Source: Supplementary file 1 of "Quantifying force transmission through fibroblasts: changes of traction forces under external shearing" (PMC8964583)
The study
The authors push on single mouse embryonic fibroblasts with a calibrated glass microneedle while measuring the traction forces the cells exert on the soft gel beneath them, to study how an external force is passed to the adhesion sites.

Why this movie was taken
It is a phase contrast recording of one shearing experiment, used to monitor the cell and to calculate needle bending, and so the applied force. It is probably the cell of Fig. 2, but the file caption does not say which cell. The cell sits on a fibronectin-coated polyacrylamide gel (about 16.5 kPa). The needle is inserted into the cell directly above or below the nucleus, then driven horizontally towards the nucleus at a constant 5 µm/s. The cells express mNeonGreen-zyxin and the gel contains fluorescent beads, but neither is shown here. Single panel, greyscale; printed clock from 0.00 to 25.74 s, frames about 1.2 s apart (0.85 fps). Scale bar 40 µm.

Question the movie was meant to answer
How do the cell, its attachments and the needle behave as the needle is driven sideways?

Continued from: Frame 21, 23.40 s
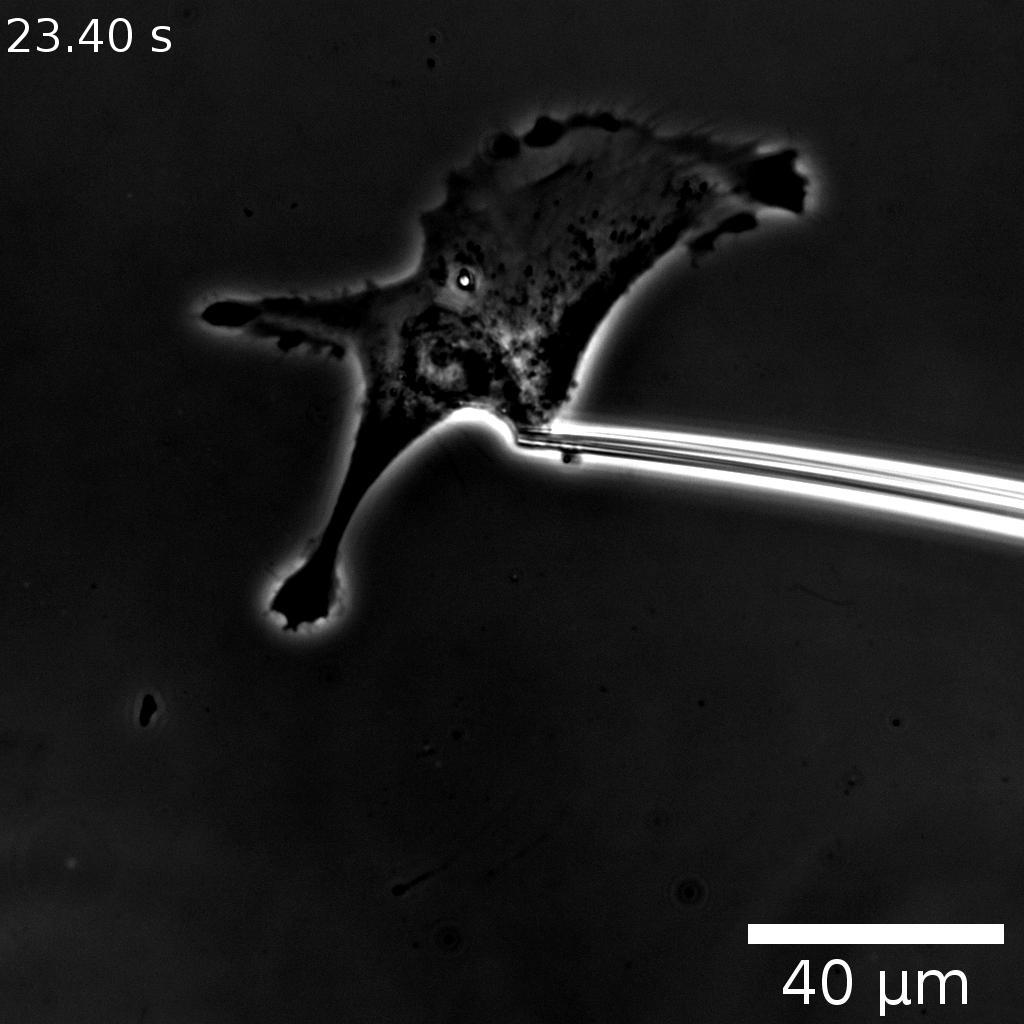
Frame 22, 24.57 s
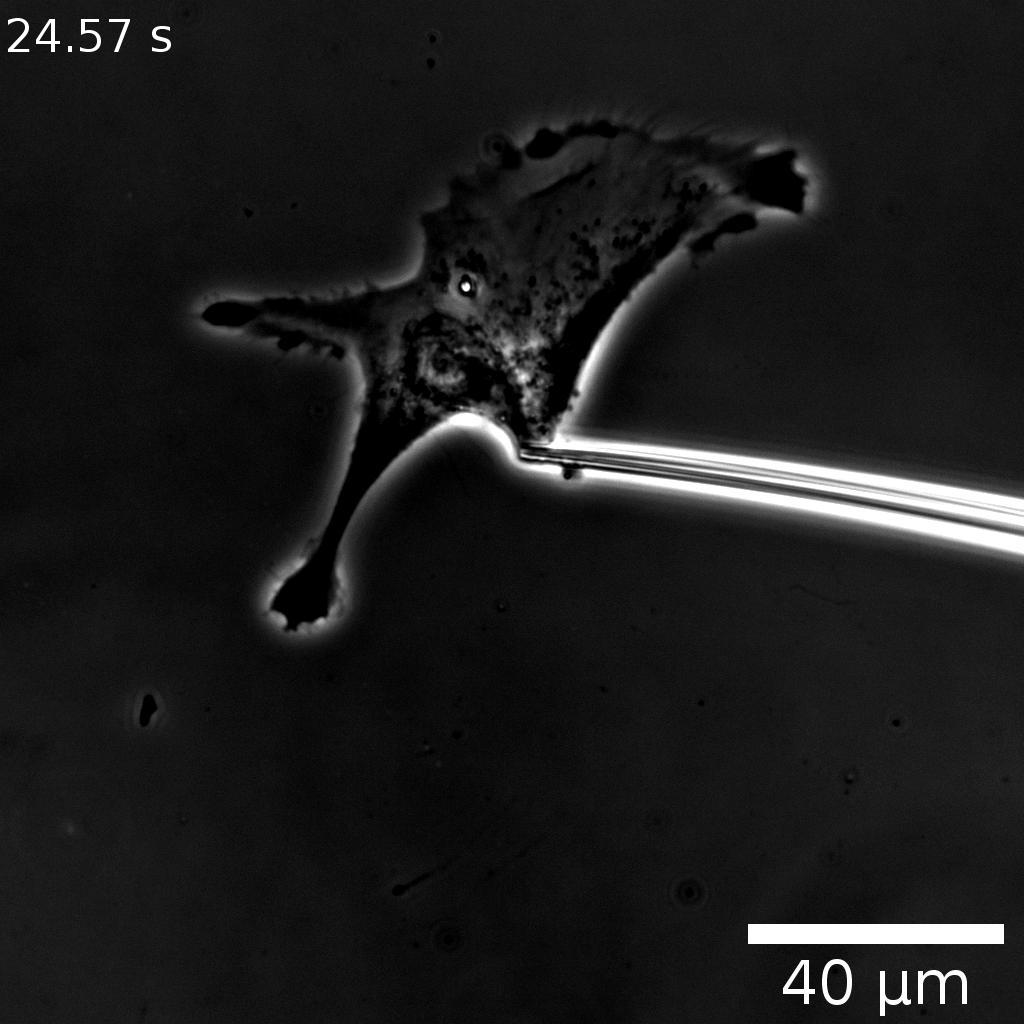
The fibroblast is now yielding across its full width as well as at the needle. The tip advances about 2.4 µm in 1.2 s, nearly as far as the visible shaft, so the needle gains less bend than before. The drive should still add more than the tip gives back, so force is probably rising, but more slowly. Meanwhile the refractile granule follows by about 1 µm, clearly faster than in the previous 2.3 s.

The ruffled rim opposite the needle clearly draws inward, by about 1.5 µm in this single step, twice what it moved in the previous two together. As it withdraws, a hazy ring that had been emerging at its old edge comes fully into view; the dark ruffle itself moves inward with the rim, so the ring is probably an out-of-focus object that the cell was covering. Adhesions along this rim are probably slipping or peeling as the cytoskeleton carries tension to them; elastic recoil of the pre-tensed lamella could add to the movement. Tip slip alone no longer explains the yielding.

The nucleolus-like spots also shift about 1 µm with the surrounding cytoplasm. The tail foot, fork and lamella corner still hold, so failure is selective.

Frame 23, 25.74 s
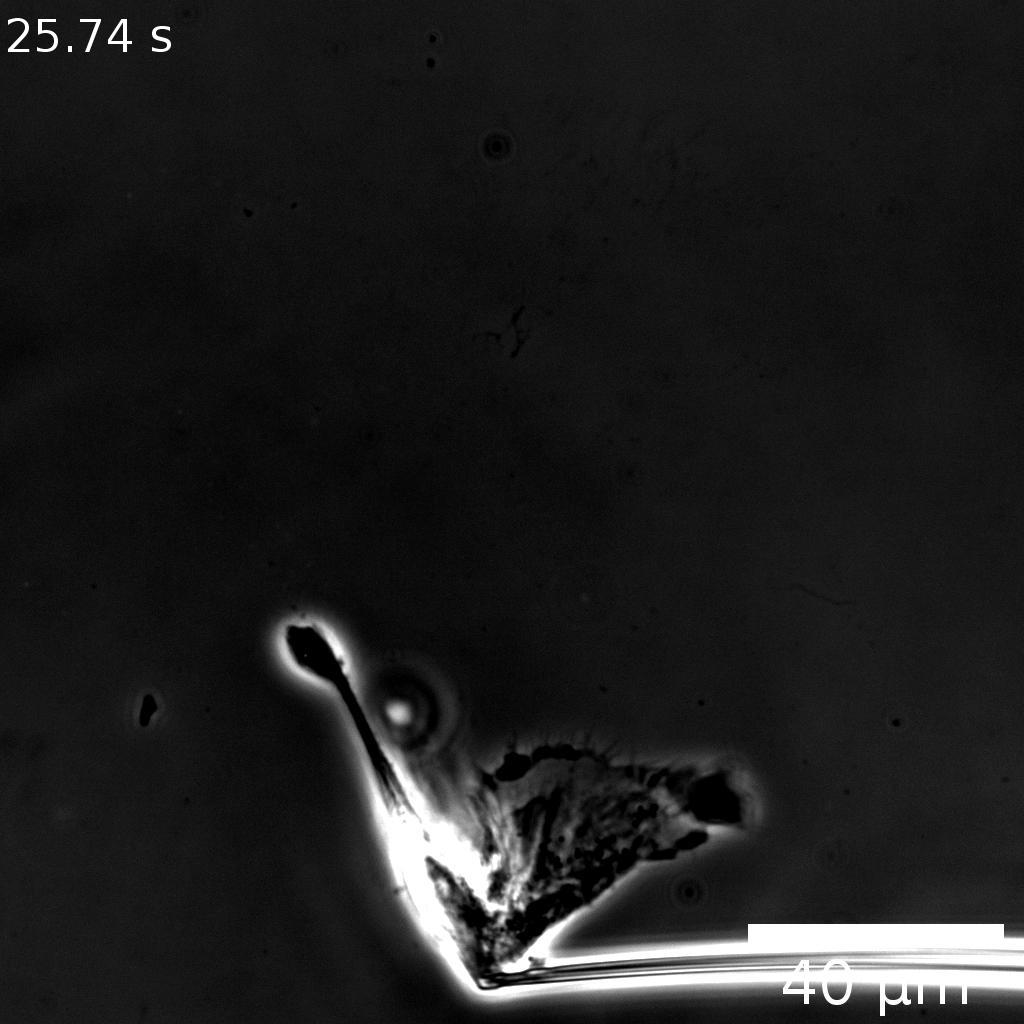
The fibroblast's anchorage fails almost completely, and the needle's stored elastic energy carries the cell away. The tip travels about 80 µm in 1.2 s, whereas the drive alone would give about 6 µm. That jump is close to the lag built up over the whole push, and the needle returns nearly to its starting shape, so most of its bending has been released.

Adhesions probably failed in a cascade, each loss loading those remaining, but detachment happened between frames and its order is unseen. The lamella comes away as a coherent sheet, keeping its ruffles, spikes and corner, with striations converging on the needle. Only faint traces remain on the gel, so separation was mainly at the cell-gel interface or membrane, not through the cell. In the companion bead recording, the gel springs outward past its position before the push, most strongly near the lamella corner. The cell has therefore lost its own contractile grip as well as the added load. A defocused refractile body, perhaps the towed granule, suggests part of the cell has lifted.

The tail foot's outer end stays near its old site and the tail has swung around it, making it probably the last anchor, although the gel there has also relaxed.

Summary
This fibroblast behaves as one connected contractile network, anchored to the gel at its periphery and loaded by a bending needle. From 0 to 24.57 s the tip lags the drive and bending grows, more slowly in the steps ending at 22.23 and 24.57 s. By 23.40 s the tip has advanced about 31 µm, against about 117 µm expected from the stated drive. Deformation begins around the tip and in the tail-side margin, which bows outward within the first seconds and bulges clearly by 10 s. It then draws in a tongue of granular cytoplasm.

The rim opposite the needle creeps inward throughout: about 1 µm by 17.55 s, 2.5-3 µm by 23.40 s and 4 µm by 24.57 s. The nucleolus-like spots follow slowly (about 2 and 4 µm by 14 s, unequally), so the nucleus is dragged and probably turned or sheared. Near 22 s the cell partly yields at the tip. Before 25.74 s most attachments fail, and the needle springs forward about 80 µm with the cell still on it, the tail foot trailing.

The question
The movie answers this clearly for the needle and visible cell shape, and only partly for the attachments. The needle bends progressively until 24.57 s and releases most of its bending by 25.74 s. The cell deforms mainly near the needle, but tension reaches the opposite rim long before detachment. The forked protrusion, lamella corner and tail foot hold position through 24.57 s. At 25.74 s the fork and corner have left their sites, while the foot's outer end remains near its own.

The companion recording of beads in the gel adds where the load went. Before release, the gel is drawn along by about 0.1-0.16 µm beneath the lamella and cell body, but by only about 0.05 µm or less at the tail foot, fork and corner. After release it recoils outward past its starting position, by up to about 0.28 µm near the corner, showing the cell's own resting pull. Added force therefore went mainly to adhesions under the lamella and body. Neither recording shows zyxin or which adhesion failed first, and the final detachment fell between phase-contrast frames. Force also needs the needle's stiffness.

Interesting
The opposite rim creeps inward many seconds before catastrophic detachment. Gel deformation is far too small to explain it, leaving adhesions that slip or peel, or a lamella retracting over fixed adhesions. I am confident of the movement, not its cause. Fast zyxin imaging, and holding the needle still at 15 s, would separate these.

The tail reverses direction around its foot, which stays near its original site. The small gel displacement there suggests that it lay where added load was low, rather than necessarily being stronger. The pivot is fairly certain; the reason is a guess. Vinculin or integrin imaging, and pushing from the opposite side, would test whether strength or geometry decides.

A small branched residue appears on the gel at 25.74 s where the cell body had been. It could be membrane or adhesion remnants, or matrix the cell had assembled, though debris is possible. Two other fibroblasts in the study's movies also detach abruptly and leave material behind. Confidence in its identity is low. Staining afterwards for membrane, integrin, zyxin and fibronectin would show whether bonds failed at the ligand or inside the cell.

